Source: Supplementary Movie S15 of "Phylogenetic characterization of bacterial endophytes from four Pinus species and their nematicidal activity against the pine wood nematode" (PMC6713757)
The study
The authors isolated bacterial endophytes from needles, stems and roots of four pine species in Korea, made ethyl acetate crude extracts from cultures, and tested them in vitro on eggs, L3/L4 juveniles and adults of the pine wood nematode Bursaphelenchus xylophilus.

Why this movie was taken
It belongs to the adult-stage test. Adults (9 days of growth on the fungus Botrytis cinerea; average length 773 µm) were placed in water with crude extract of Bacillus sp. (isolate EB 93) at 1,000 ppm and viewed after 24 h. Companion movies show water, solvent (3% DMSO in methanol), abamectin and another bacterial extract. Single greyscale microscope view, with no fluorescent marker described. Seven frames; the printed clock runs from 00:00 s to 00:06 s, read here as 0 to 6 s, about 1 s per frame. This clock is filming time, not time since treatment. Scale bar 100 µm.

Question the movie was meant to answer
After 24 h with this extract, what are the posture and movement, if any, of the adult nematodes?

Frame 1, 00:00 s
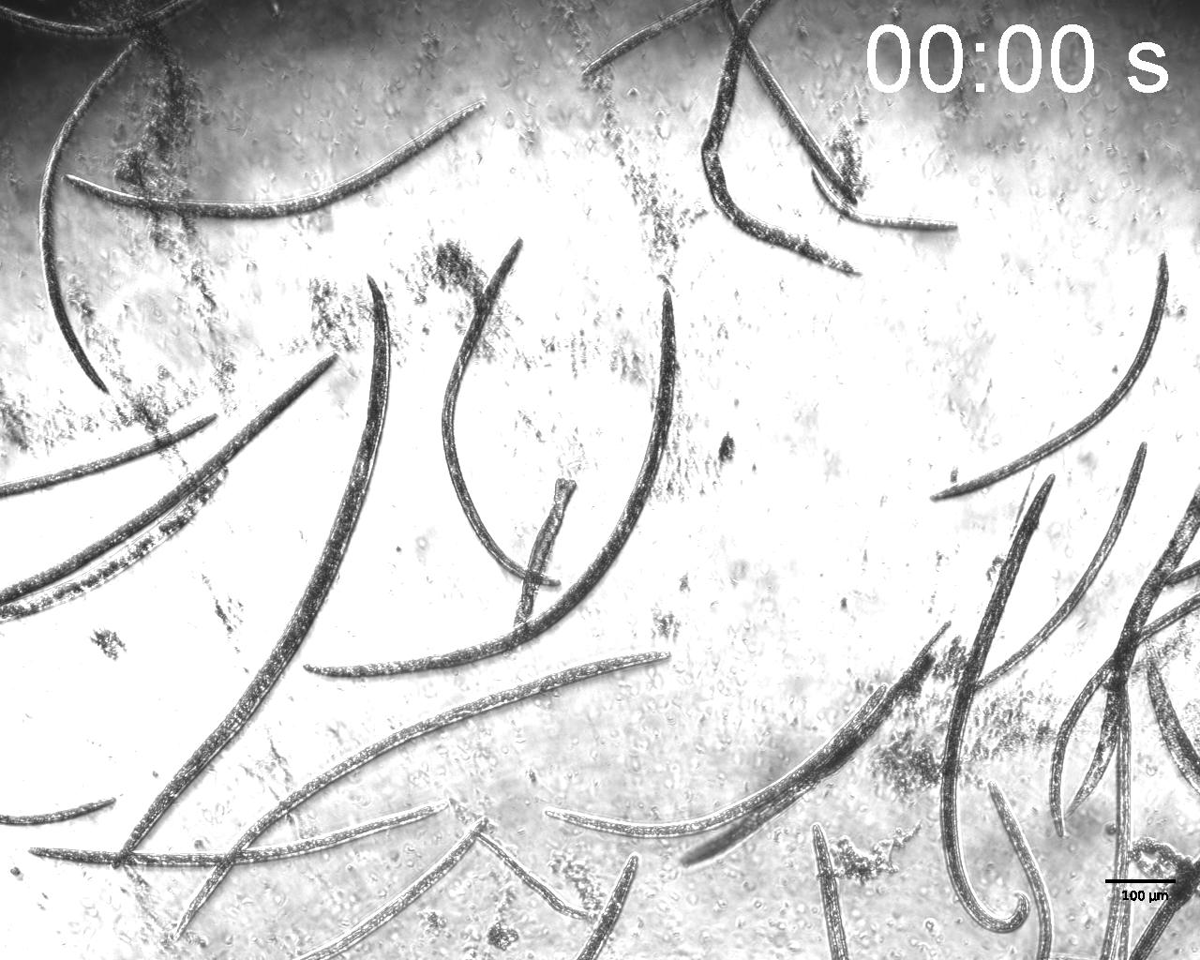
These are adult pine wood nematodes: tubes of flexible cuticle lined with longitudinal body-wall muscle and kept taut by internal fluid pressure, with the gut and gonad inside. In nematodes generally, motor neurons excite muscle on one side (acetylcholine) while inhibiting the opposite side (GABA), and the alternation sends bends along the body; in water a healthy adult usually thrashes in S-shaped waves. The test asks whether 24 h in the Bacillus EB 93 extract has stopped that system, by blocking nerve or muscle or by killing the animal.

Most adults lie straight or in a single open arc, with few of the multiple bends expected of swimmers. In other work, living pine wood nematodes are S-shaped, wavy or coiled, while animals dying in abamectin or rotenone are first paralysed and then stiffen into C or J shapes [PMC12470252]. The postures here resemble the treated ones, but one frame cannot show stillness. The worm with a tight terminal hook could be such a J shape, or a male with a naturally curved tail. Most bodies keep smooth outlines and dense, granular contents, probably gut and stored lipid, so the cuticle has largely held. The clearest exception lies beside a thick adult at the left: its contents have broken into clumps inside a clear cuticle, consistent with a decaying corpse, though when it died is unknown. A sharply bent worm is also uneven, its contents thinning toward one ragged end. Paralysis and death can look alike here, so the following seconds matter.

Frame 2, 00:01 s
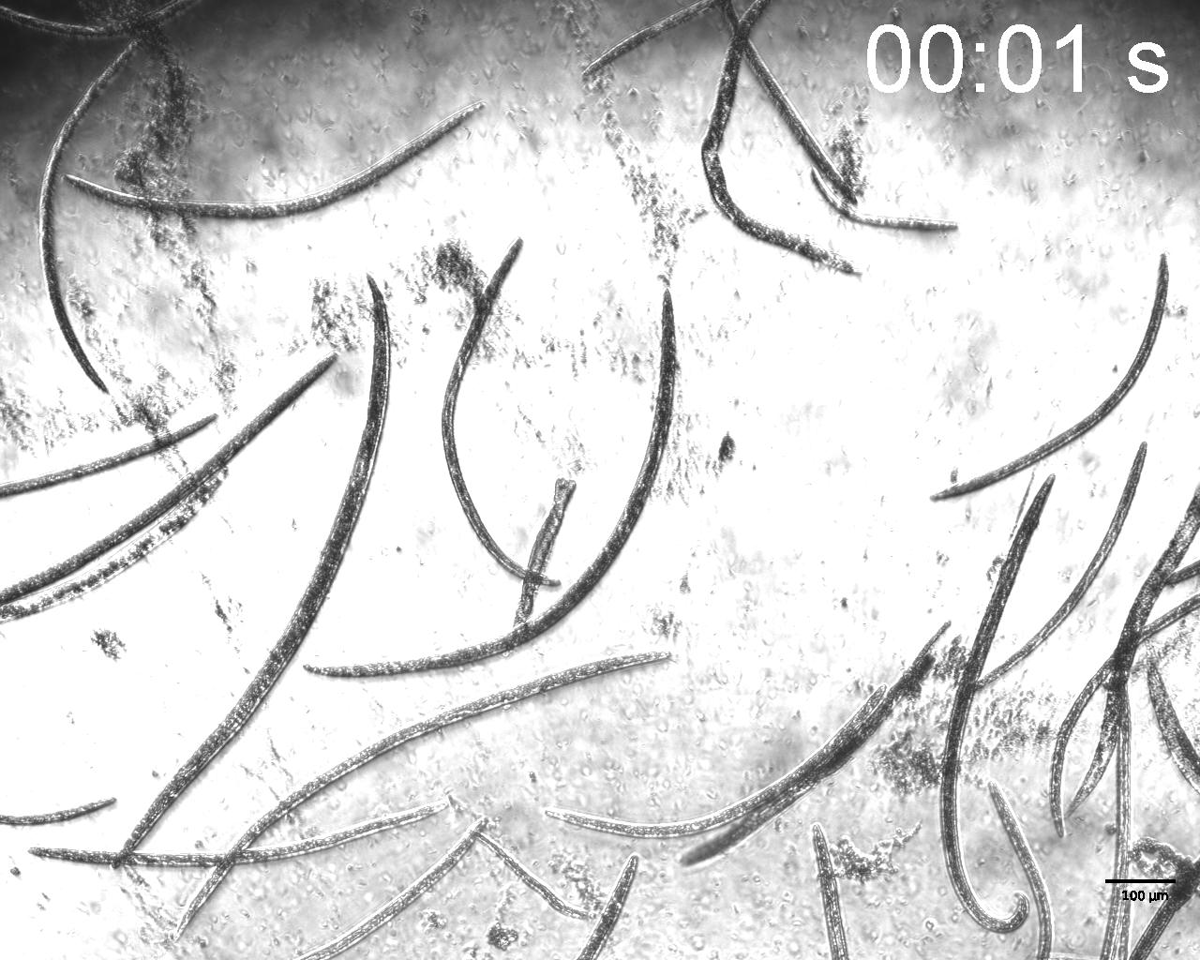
Over this second, no adult visibly bends. Heads, tails and mid-bodies keep the same curves, including the sharply bent worm and the hooked end, so the body-wall muscle is producing no detectable alternating contraction. Adults in the companion water and solvent movies do the opposite: most take up a new pose within a single second, so that only about a fifth of the area occupied by bodies is still occupied a second later, against more than nine tenths here. Fine suspended particles have shifted between the worms, so the fluid is live while the animals are not moving.

This strengthens the earlier reading of immobility, and makes a slow frame rate an unlikely explanation for it. The varied, mostly open curves argue against one strong contraction shared by all the animals. They do not say whether muscle is slack, held by steady tension or stiffened after death, because the cuticle and remaining internal pressure could hold a shape in each case. One second cannot rule out rare twitches, and without a touch or recovery test paralysis and death both remain open.

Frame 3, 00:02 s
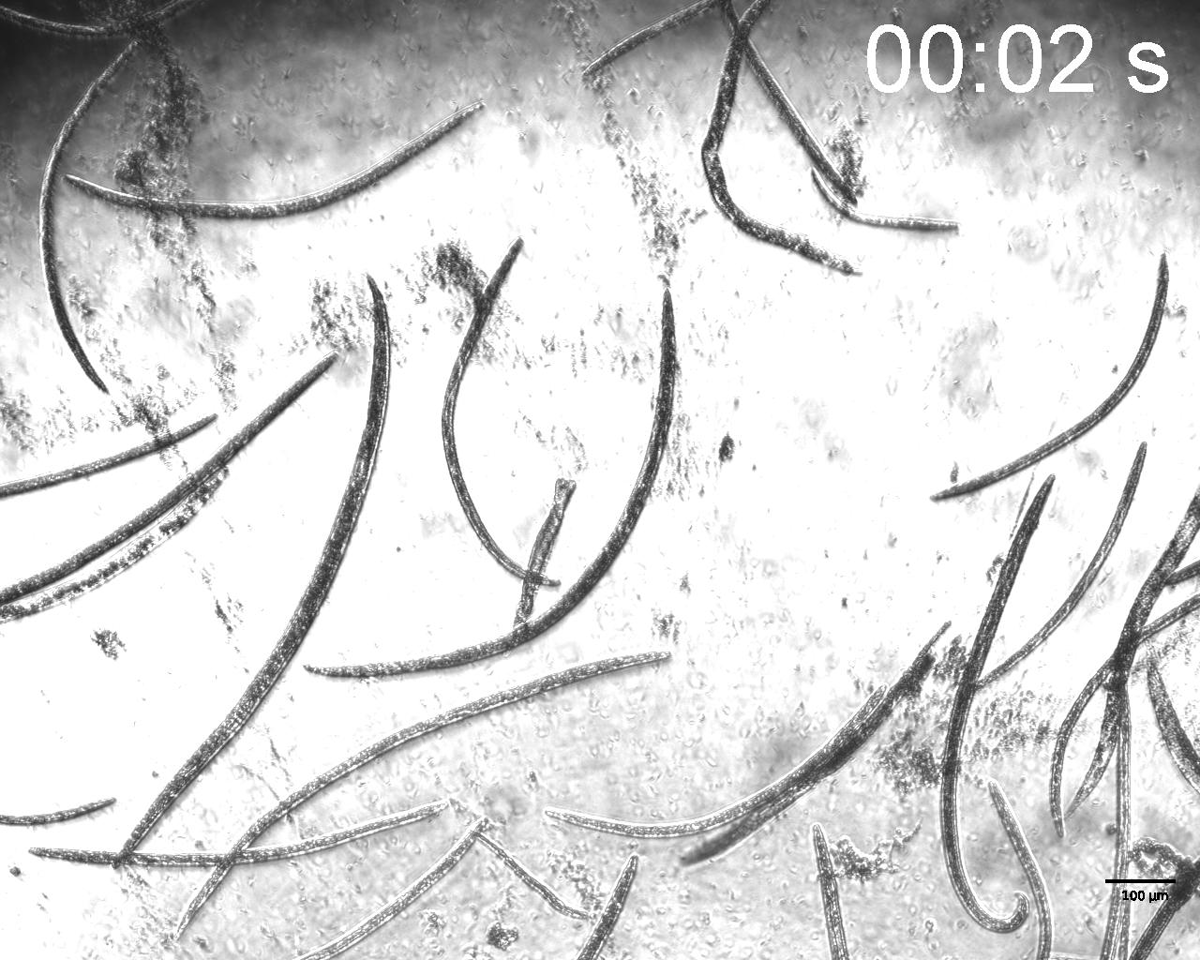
The adults remain motionless for a second interval, so the body-wall muscle still shows no sign of activity. Each worm keeps its bend and its position against its neighbours, while loose flecks drift and a faint out-of-focus clump passes beside the flank of the short, blunt-ended body near the centre. The water is therefore still moving, and it does not visibly carry or flex the worms.

The narrow ends are as still as the mid-bodies. In other nematodes, head and neck muscles have partly separate nerve control, and an animal that has stopped swimming may still move its head. Losing both points toward a body-wide failure of nerve or muscle, or death, and makes a resting pause less likely without excluding it over two seconds. Granular contents show no visible shift along the bodies, but pharyngeal pumping would be too fine to judge here. The short body is about 220 µm long but roughly as wide as an adult, whereas second-stage juveniles of that length are only about 10 to 12 µm wide [PMC2771284]; it is therefore probably a broken piece of an adult, though when it broke is unknown.

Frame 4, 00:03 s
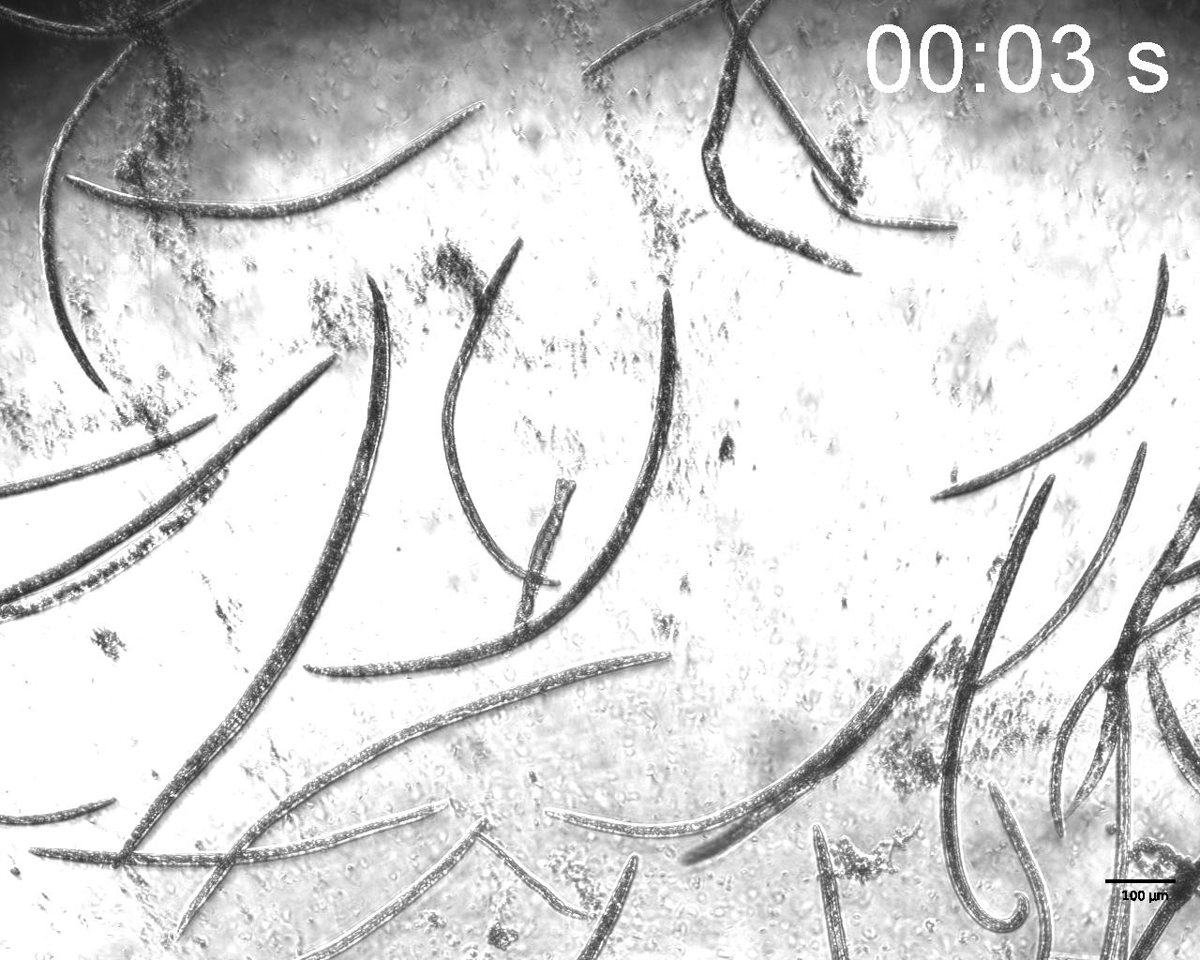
The adults stay immobile for a third second, with no bend starting or travelling along any body. The degraded worm at the left now serves as a built-in reference for a body without working muscle: the intact thick adult beside it is just as still, and the clumps inside the degraded worm also keep their places. Matching stillness does not prove the intact animal is dead.

Particle aggregates, some near worm tips and others along bodies or in open water, hold their general arrangement, although faint out-of-focus flecks nearby shift. Even small head sweeps would probably stir the aggregates at the tips, so this supports the loss of head movement. Abamectin opens inhibitory chloride channels and blocks nerve conduction, and in the companion abamectin movie the adults also lie still in open arcs, some with hooked ends, apart from one small S-shaped worm that keeps moving. In *C. elegans* paralysed by a related drug, ivermectin, blue light can restore swimming [PMC13110406], so complete stillness can hide muscle that still works. The shared postures cannot identify the extract's target: abamectin and rotenone act differently, yet leave pine wood nematodes with similar shapes [PMC12470252], and a crude extract may contain several active compounds.

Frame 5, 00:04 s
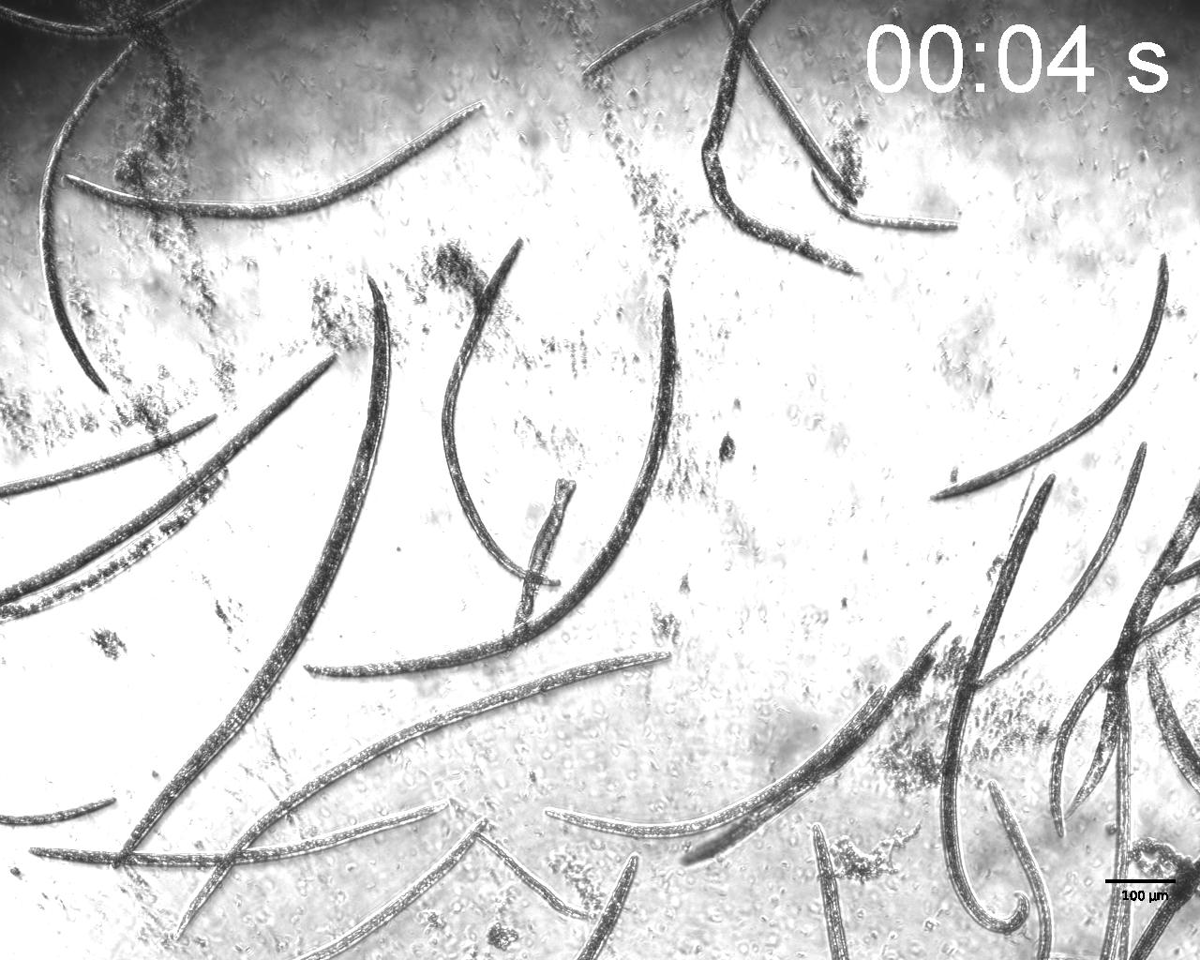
The adults show no body movement for a fourth second, so their body-wall muscle still gives no sign of rhythmic drive. Each arc, the sharp mid-body bend and the hooked end keep their curvature, and crossing worms do not slide over one another, while small out-of-focus flecks around them change. The largest displacement is a sideways shift of about 1 µm in one body near the edge of the field, without a visible change in its curve, which fits passive jostling better than contraction. In *C. elegans*, swimmers can rest for several minutes at a time [PMC2834598], so the length of this pause proves nothing by itself. The stronger argument is that every adult here is still, while most adults in the companion water and solvent movies swim; a shared effect of treatment or death remains the better explanation.

The short central body supports the earlier guess that it is a fragment: one end is flared and ragged, and its outline is uneven, as expected once a torn cuticle loses internal pressure. Most neighbours remain smooth and evenly tapered, so they have probably kept much of their pressure. Their failure to move therefore need not come from collapse of the body, though recently dead worms can also keep their shape.

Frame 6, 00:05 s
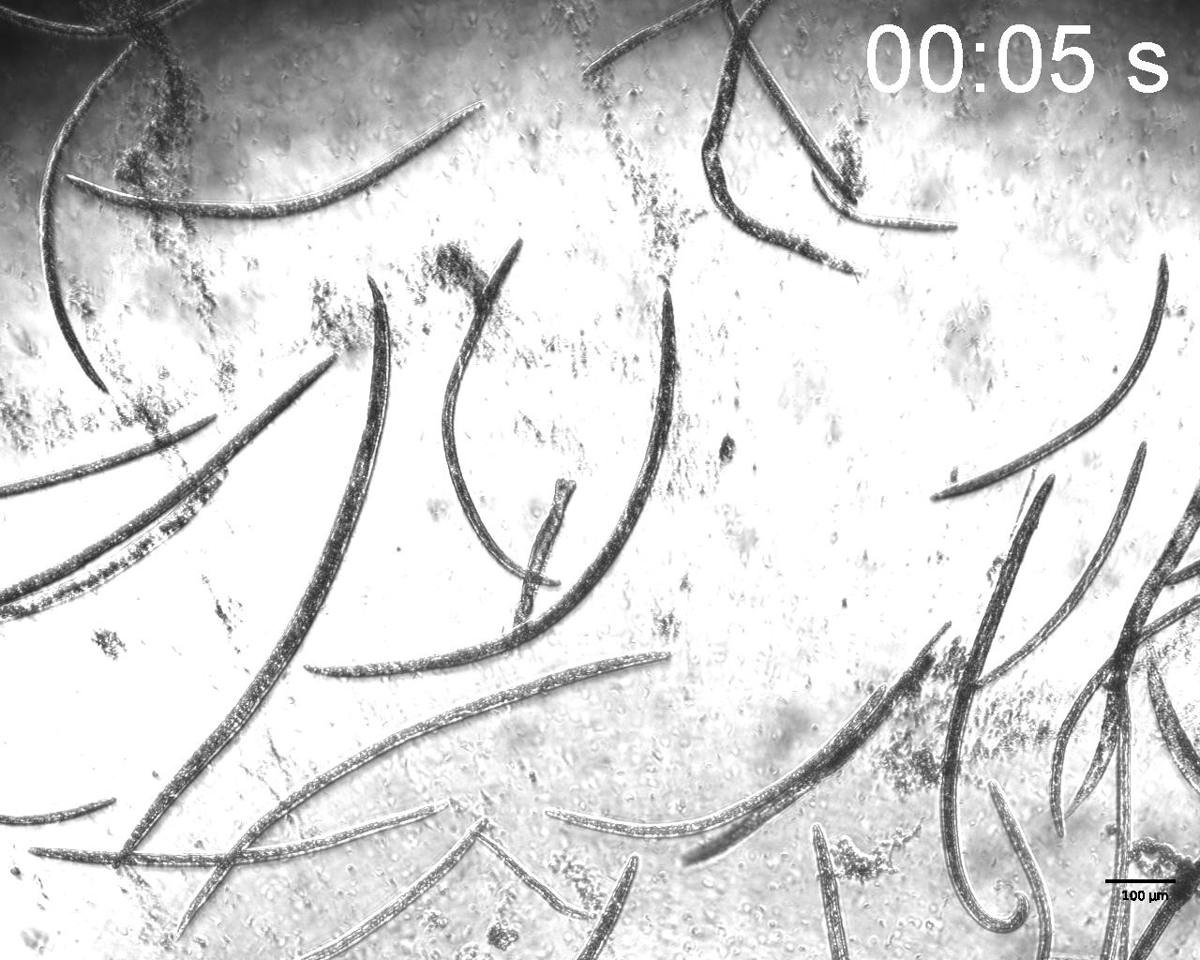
The adults are still immobile across a fifth second, and their curvature shows neither rhythmic bending nor a slow tightening or relaxing. Two worms lying side by side in the lower part of the field keep the same contact and do not slide along each other. The ragged fragment, which cannot move itself, shifts by less than 1 µm, while faint out-of-focus flecks appear and change in the open water.

No animal is visibly caught in the act of becoming paralysed, though five seconds cannot show change over minutes or hours. A fixed arc could reflect muscle that is no longer driven, steady contraction on one side, or stiffening after death, and this view cannot measure muscle tension. The last is plausible here: pine wood nematodes treated with abamectin or rotenone stiffen into C and J shapes as mortality rises [PMC12470252]. Nor do smooth, extended bodies argue against death, because in *C. elegans* the body shrinks at death and then recovers its size [PMC5863043].

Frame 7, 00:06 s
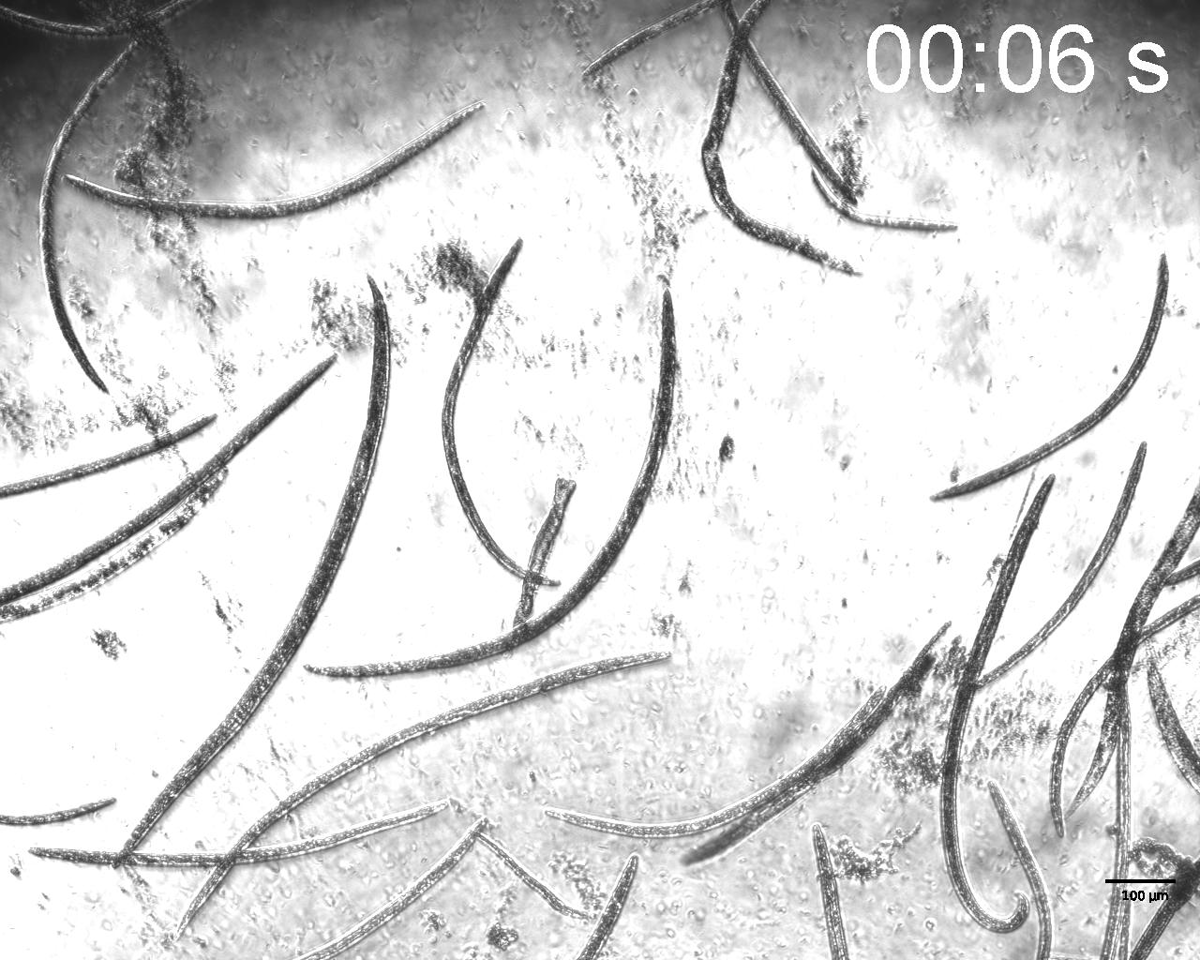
The adults finish the six seconds without one visible body bend, so no body-wall muscle in view has shown rhythmic drive after 24 h in the extract. Near the degraded worm, the intact neighbours keep their curves, and their tips stay still beside the same particle aggregates, while out-of-focus flecks change in the water around them.

The movie's answer is therefore straight to openly curved, motionless adults, most with their cuticle intact. That fits failure of nerve or muscle, or death without general rupture of the body. The companion movies support a treatment effect: after 24 h in water or solvent most adults still swim, with only a few still bodies, whereas adults in abamectin lie almost as motionless as these. The authors scored 70% of adults in this extract as dead and paralysed, so an entirely still field should not be read as the rate for the whole test. Separating paralysis from death would need touch, or washing the worms and watching for recovery; in another study of this species, many apparently rigid worms moved when touched [PMC9121001].

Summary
Adult pine wood nematodes move by bending a pressurised, cuticle-covered tube. In nematodes generally, motor neurons excite body-wall muscle on one side while inhibiting the other, and the alternation sends waves along the body, seen in water as thrashing. Here, 24 h into exposure to the Bacillus EB 93 extract, that output is absent. At 0 s the adults lie straight or in open arcs, with one sharp mid-body bend and one hooked end, which could be a male's tail or a J-shaped dying posture. From 1 to 6 s these curves persist, no head sweeps, and crossing or touching worms do not slide over one another; body shifts stay near 1 µm. Suspended flecks change around them throughout, so the recording is live and the stillness belongs to the animals. In the companion water and solvent movies most adults take up a new pose every second, while those in abamectin are almost all still. Most bodies here keep smooth outlines and granular contents, while one degraded worm, one ragged fragment and the sharply bent worm have lost normal structure. The shared stillness fits failed nerve or muscle function, or death, without general rupture of the cuticle. The C and J shapes resemble pine wood nematodes stiffening in abamectin or rotenone [PMC12470252]. The movie shows the outcome, not its onset.

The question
After 24 h with the extract, the adults are motionless, mostly straight or openly curved, and largely intact. The movie answers posture and movement clearly for this field and these six seconds: the 0 s frame shows the postures, and comparing it with 2, 3, 5 and 6 s shows the same curves and contacts while flecks change. Rare twitches or small pharyngeal movements could be missed at about one frame per second. The swimming adults in water and solvent make an effect of the extract likely, although a few bodies lie still there too and each condition is one field. The authors scored 70% of adults as dead and paralysed, so this wholly still field does not give the rate. It does not show whether the worms are paralysed or dead. That needs touch or recovery tests, since many rigid pine wood nematodes in another study moved when touched [PMC9121001].

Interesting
First, one worm has clumped contents in a clear cuticle beside an intact, equally still adult. In abamectin or rotenone, pine wood nematodes pass from paralysis to stiffening and then to fragmented internal tissue [PMC12470252], so the two may be at different stages of one sequence, or the clumped worm may have died before treatment. I am confident of the difference, unsure of its cause. Hourly imaging with a dye that enters dead cells, in extract and solvent, would show the order of paralysis, death and decay.

Second, particle aggregates sit beside several worm tips, along some bodies and in open water. Similar aggregates occur in the abamectin movie but not obviously in water or solvent, so they are probably not peculiar to this extract. They could be material leaked from dying worms, microbes, or precipitate that swimming worms would otherwise disperse. Confidence is low. Worm-free extract, counts at tips versus mid-bodies, and protein or DNA staining would separate these.

Third, one worm has an angular bend, an uneven outline and contents that thin toward a ragged end, unlike its neighbours' smooth arcs. This may mark local muscle damage or lost internal pressure during decay, or handling injury. Confidence is low to moderate. Actin staining of muscle and kink counts in controls would test it.

